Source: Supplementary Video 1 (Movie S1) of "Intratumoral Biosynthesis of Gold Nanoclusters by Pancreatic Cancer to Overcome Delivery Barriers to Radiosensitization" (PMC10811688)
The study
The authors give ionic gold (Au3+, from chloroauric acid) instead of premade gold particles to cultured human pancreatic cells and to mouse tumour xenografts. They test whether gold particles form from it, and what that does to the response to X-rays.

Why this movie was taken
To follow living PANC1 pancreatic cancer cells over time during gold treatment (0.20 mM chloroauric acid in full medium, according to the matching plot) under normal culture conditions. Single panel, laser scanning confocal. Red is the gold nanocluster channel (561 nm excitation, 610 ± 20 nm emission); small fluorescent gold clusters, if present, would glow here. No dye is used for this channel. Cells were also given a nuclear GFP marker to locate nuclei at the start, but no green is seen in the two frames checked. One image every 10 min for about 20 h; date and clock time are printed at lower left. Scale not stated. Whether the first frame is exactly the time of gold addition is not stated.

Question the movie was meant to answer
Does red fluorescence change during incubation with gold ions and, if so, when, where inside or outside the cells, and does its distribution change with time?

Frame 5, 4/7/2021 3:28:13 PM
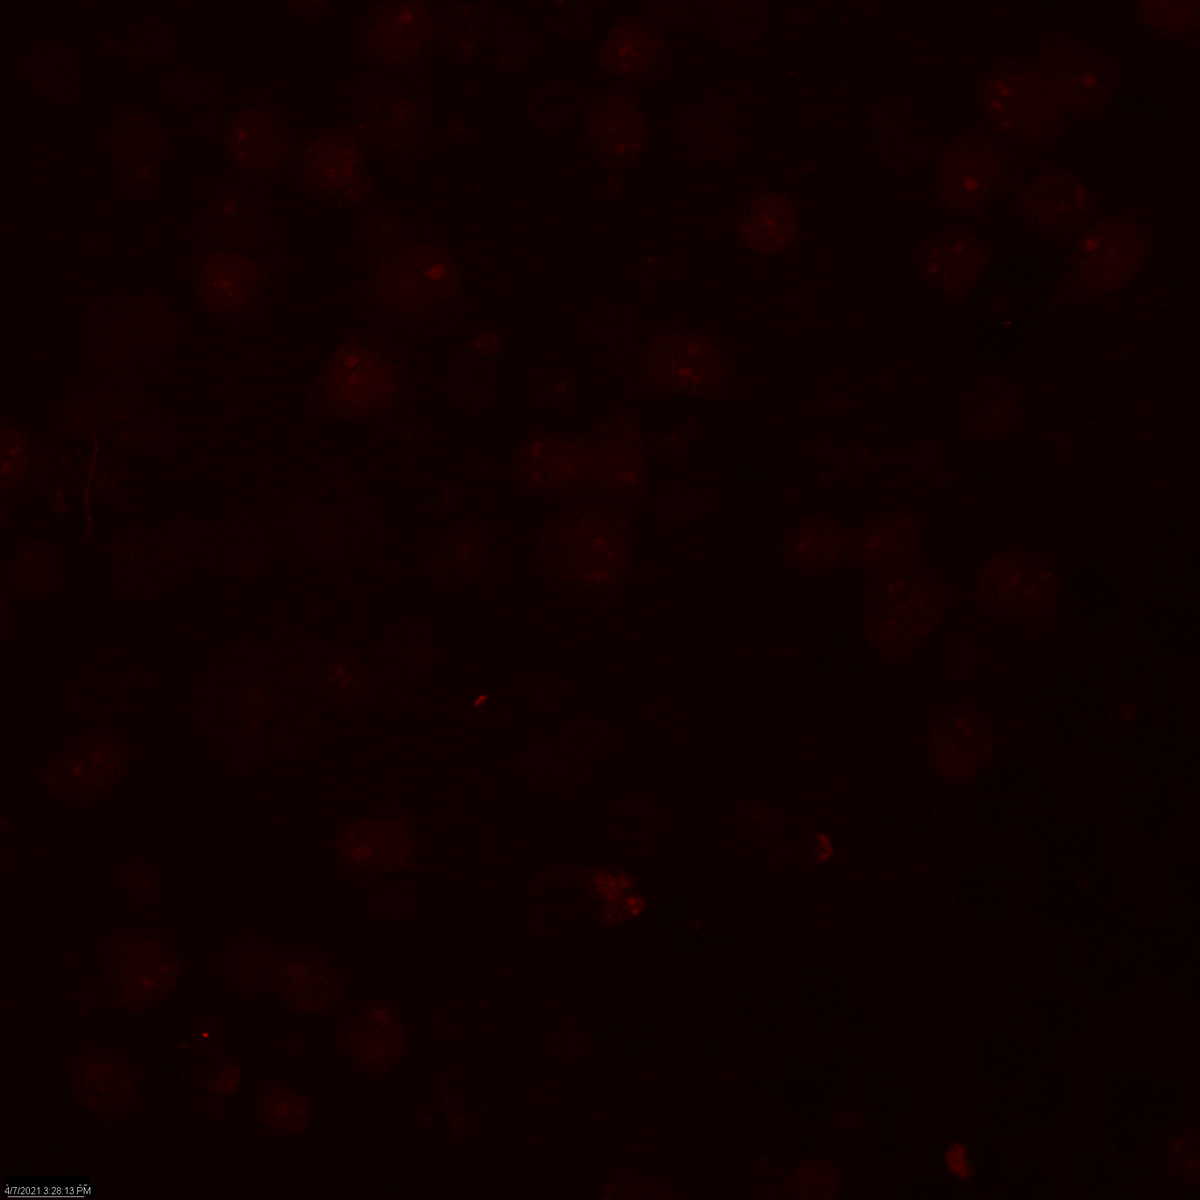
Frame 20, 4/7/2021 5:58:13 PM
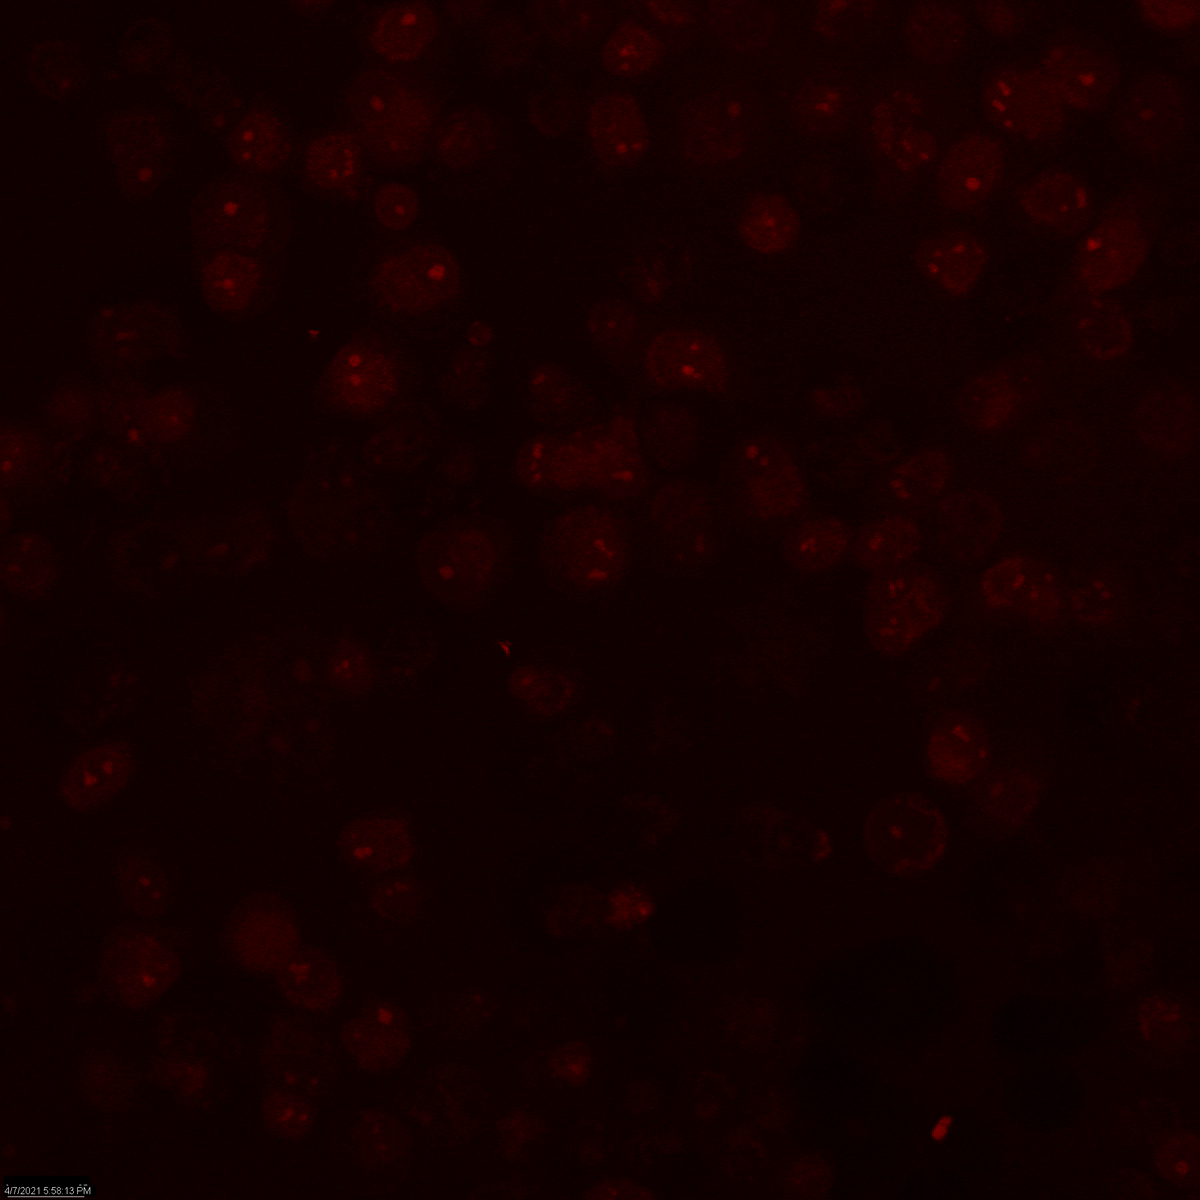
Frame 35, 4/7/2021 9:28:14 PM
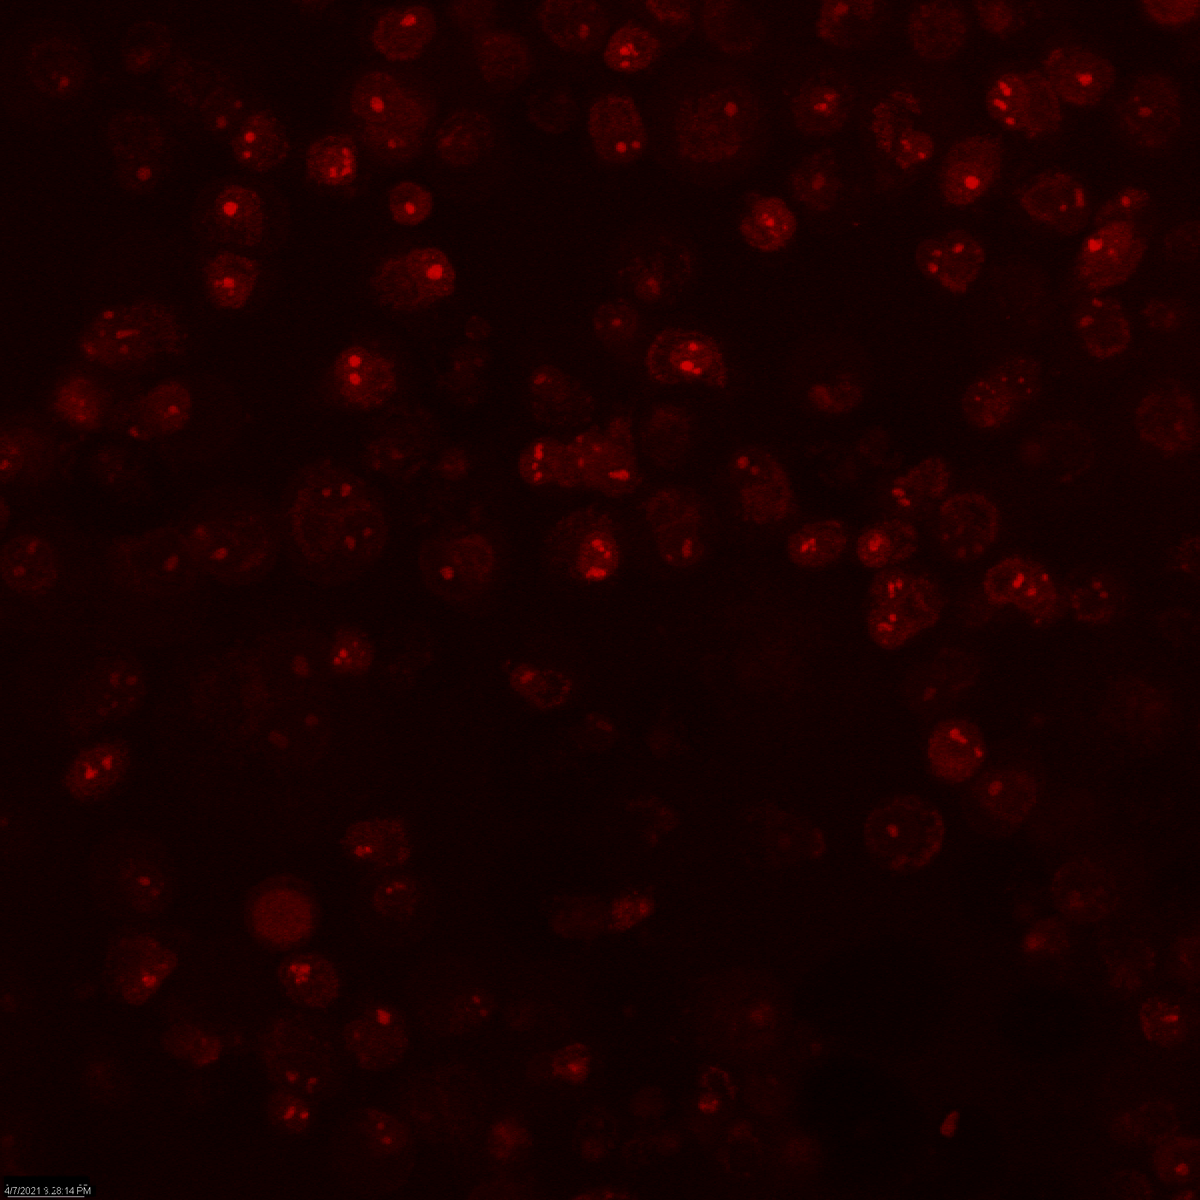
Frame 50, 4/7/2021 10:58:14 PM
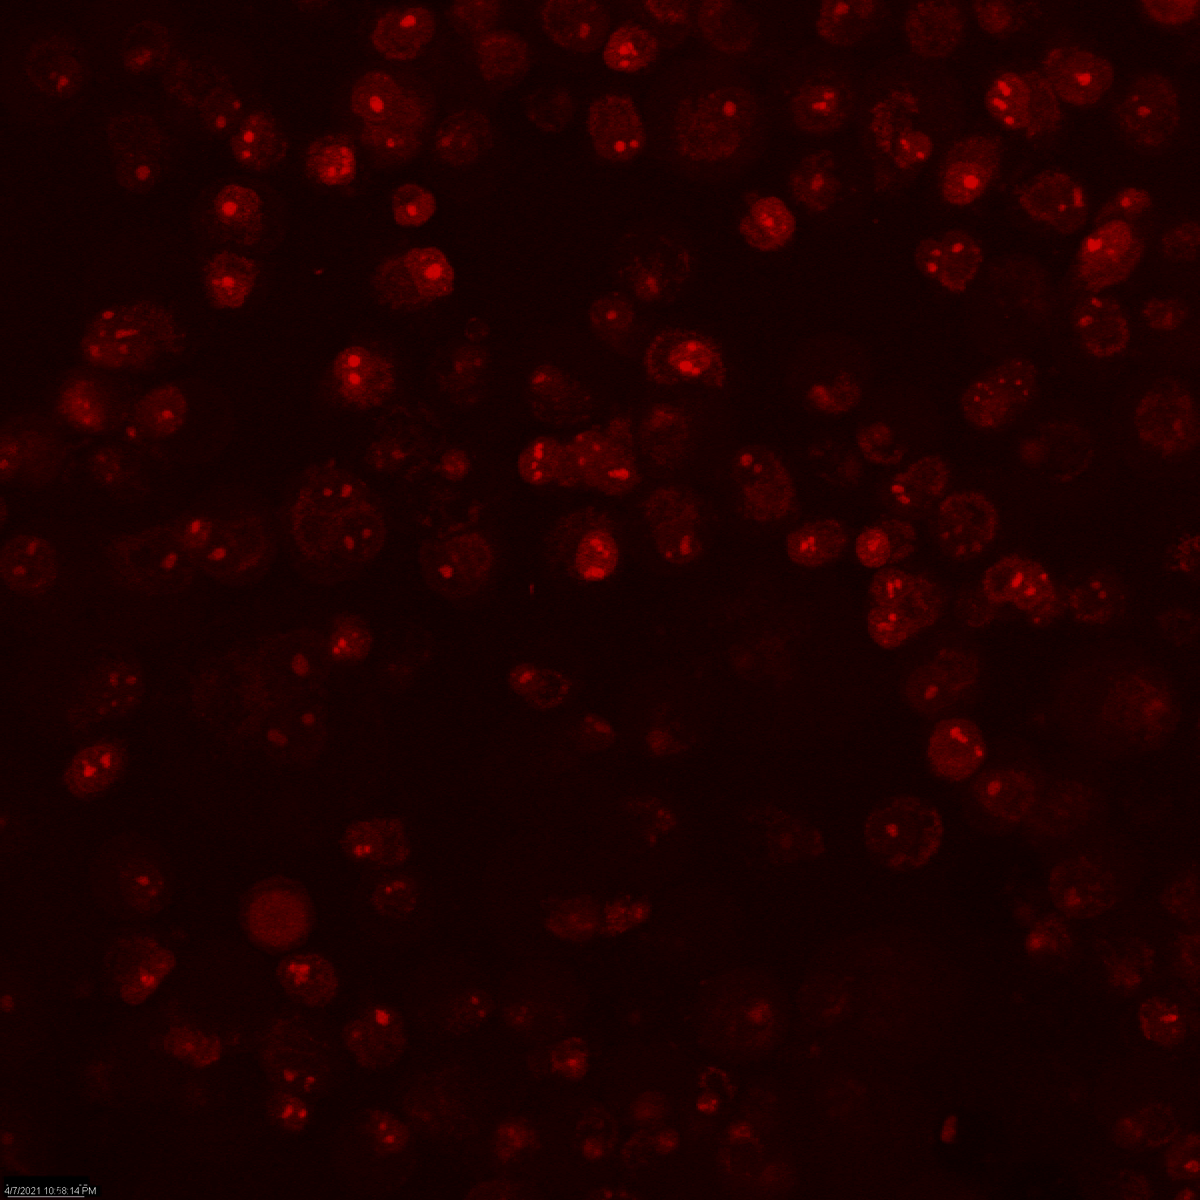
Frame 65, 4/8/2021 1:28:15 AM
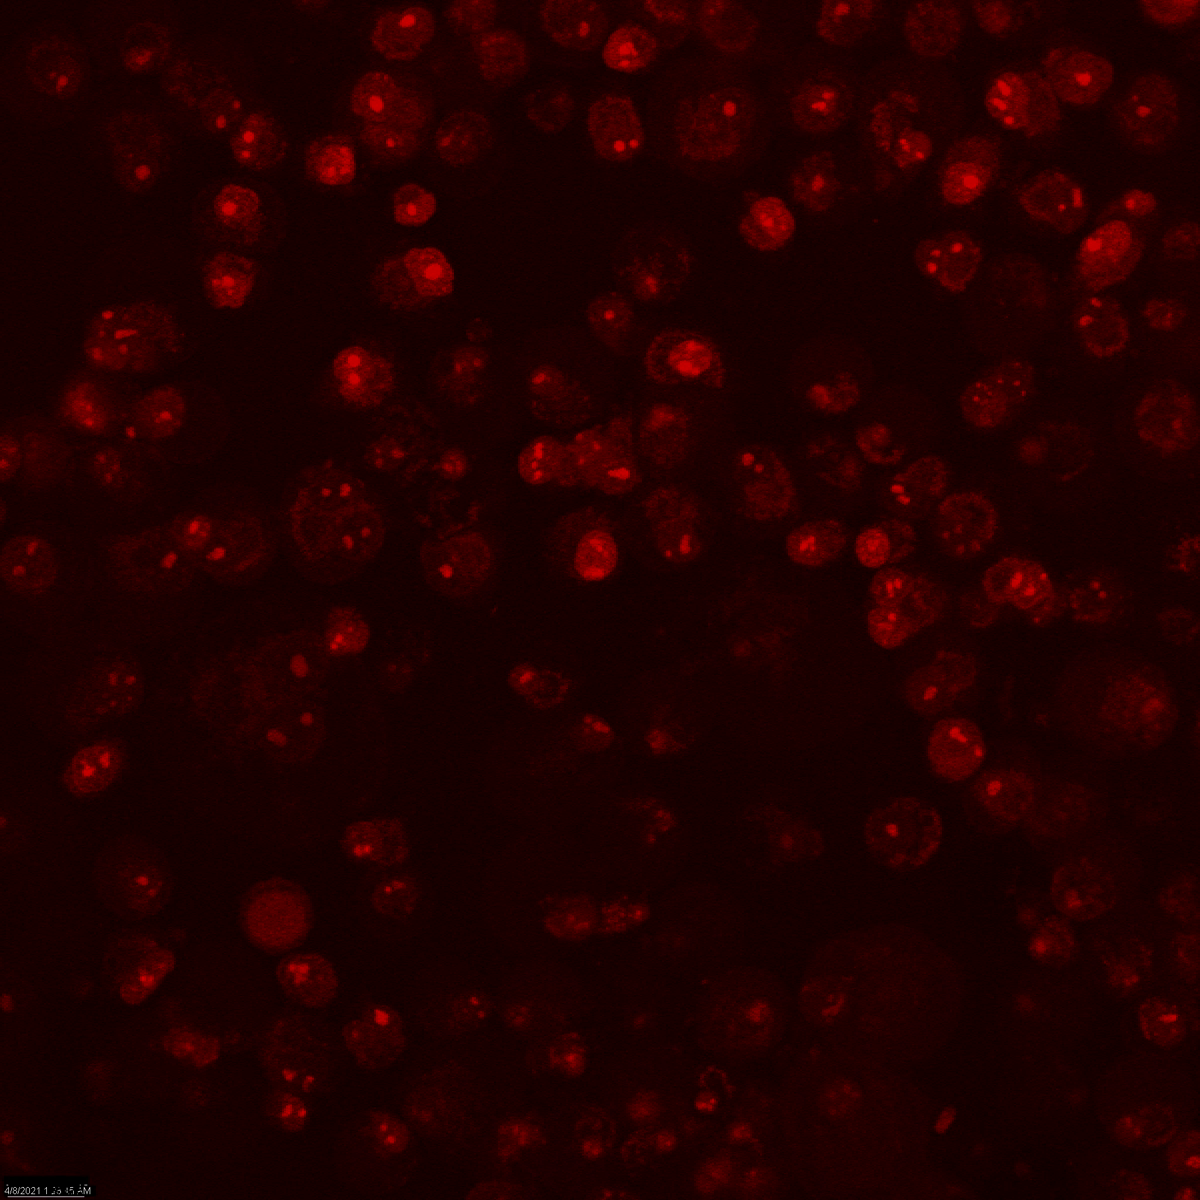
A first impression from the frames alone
Excluding cells hold out for hours, then each fills across its whole width. The frames show sharp shapes darker than the medium while lit cells surround them. Each later passes medium level and becomes an evenly pale disc, at a different time from its neighbours. This looks like a per-cell threshold, not a gradual local gold supply. Inference: either the plasma membrane barrier fails, or a thiol reserve that kept gold non-fluorescent runs out. If gold fluorescence reports barrier loss, the channel may be a label-free readout of death time as well as of cluster synthesis.

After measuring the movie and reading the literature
Some cancer cells exclude glowing medium, then fill
In one movie of pancreatic cancer cells in gold salt, at least six cells stay darker than the faintly glowing medium for hours and then each brightens past it at its own time; whether this marks a failed outer membrane, used-up chemical defences or something else was not tested.

The deciding test, an impermeant death dye with transmitted light, is not in this movie; nor are a cell-free gold control and a glutathione probe. Cause is therefore inferred throughout.

What is seen: by frames 5-6 the medium has brightened and some PANC1 cells stand out as shadows, mostly at lower right. They are cells, since the same outlines later show lit nuclei. Of 13 shapes traced, six are robust excluders, reaching 0.47-0.69 of medium against a null 1st percentile of 0.77-0.88; the other seven are shallower, or early when the medium was uneven. All six later pass medium and stay above it, at frames 40 to 72, with neighbours hours apart. Focus and drift show no event then.

The 'switch' holds for only two of six. A and B go from 0.8 to 1.2 of medium in 7 and 5 frames, across their whole width; C, D, E and F take 16 to 52. Nucleus and cytoplasm rise together in three of eight measured cells, and cytoplasm is slightly first in one. Nuclear signal leads in four, but only F is clean, with its nucleolus about 2.5 h ahead. So some gold can enter a cell that still excludes the medium signal. The first reader also dismissed supply too firmly: position explains 36% of variance in nuclear onset over 165 nuclei.

For A and B I favour loss of the membrane barrier, at about 50%. Outlines look larger afterwards, though the masks differ, and they were already fairly stable before. Exhaustion of a thiol reserve fits the slow fills and F better, and could come first. The paper's AO/PI and MTS assays found no viability loss at this dose, which speaks against widespread death.

The authors describe simultaneous, uniform onset in all cells and no detectable extracellular signal. At least six cells here do not fit that, and a shadow needs a medium brighter than the cell. The whole-cell curve in Fig 3F shows none of this. By eye, Fig 1B has a similar dark cytosol. Figs S1 and S6 were read only as legends.

Gold reduction in serum medium (PMC13281188), red plasma-protein clusters (PMC9030650) and shadow imaging (PMC10902105) are known. Nine searches of open literature found no per-cell timing of lost exclusion during gold mineralization. What is left as new is that observation, in one movie, not its cause.

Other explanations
1. Thiol/reductant reserve runs out in cells permeable to small gold species: 25-30% for A and B, and the better fit for slow C and D and for F. For: gradual fills, nucleolus first in F, final level about 2x medium; PMC13281188 argues that HAuCl4 consumes glutathione. Against: does not itself predict a larger outline. May lie upstream of barrier loss; not separable here.
2. Local gold supply, density or local cell state: 10% as sole cause, but a real contributor. For: nuclear onset (165 nuclei) correlates with y 0.54 and x 0.32, position explains 36% of variance, nearest-neighbour residuals correlate 0.51; medium is dimmer at the bottom early (15.9 vs 12.9, frame 10). This goes against the first reader's 'not a gradual local gold supply'. Against: residual SD 15 frames; adjacent A-F differ by up to 32 frames.
3. Change of cell height within the confocal slice: 10%. For: cells round up or swell, single plane only. Against: no focus jump; sharp outline seen before filling.
4. Bubbles or overlying objects: under 2%; outlines later show a lit nucleus.

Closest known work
Nearest opened: PMC10811688 (source): same movie, but claims uniform simultaneous onset and no extracellular signal. Left as new: at least six cells exclude the medium signal for hours and fill asynchronously.
PMC13281188 (opened, passages): HAuCl4 is reduced both in human cells and in complete serum medium; reductant consumption and dose-dependent death; end points only, no per-cell timing.
PMC9030650 (opened, passages): plasma proteins plus HAuCl4 give about 650 nm emitting clusters, but made with NaOH, so only an analogue for glowing medium.
PMC10902105 (opened, passages): shadow imaging with a fluorescent extracellular fluid; same negative contrast, added dye, no gold.
PMC9284136 (opened by term search, no match): review of cellular gold biomineralization.
PMC8720079 (abstract seen, not opened): dextran influx during secondary necrosis; same entry principle, other trigger.
PMC6959255 (abstract seen, not opened): intra- and extracellular gold mineralization and ion toxicity in A549.

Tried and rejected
Rejected: drift, focus jump, saturation; bubbles; one universal sharp switch (fast in only 2 of 6); a pure supply gradient as sole cause. Not usable: sub-hour timing at video refreshes every 12 frames; early trace of E, crossed by a bright moving particle; untethered area tracking, which merged A with B and C with D, replaced by a boxed mask. Not done: exhaustive count of excluders; area and outline change in cells other than A and B; single-point traces only for J, K, L, N. Grid screen: 686 of 10,000 tiles dark for at least 6 frames (including the timestamp), 559 of them ending above 1.15 times medium and 26 below 0.95.

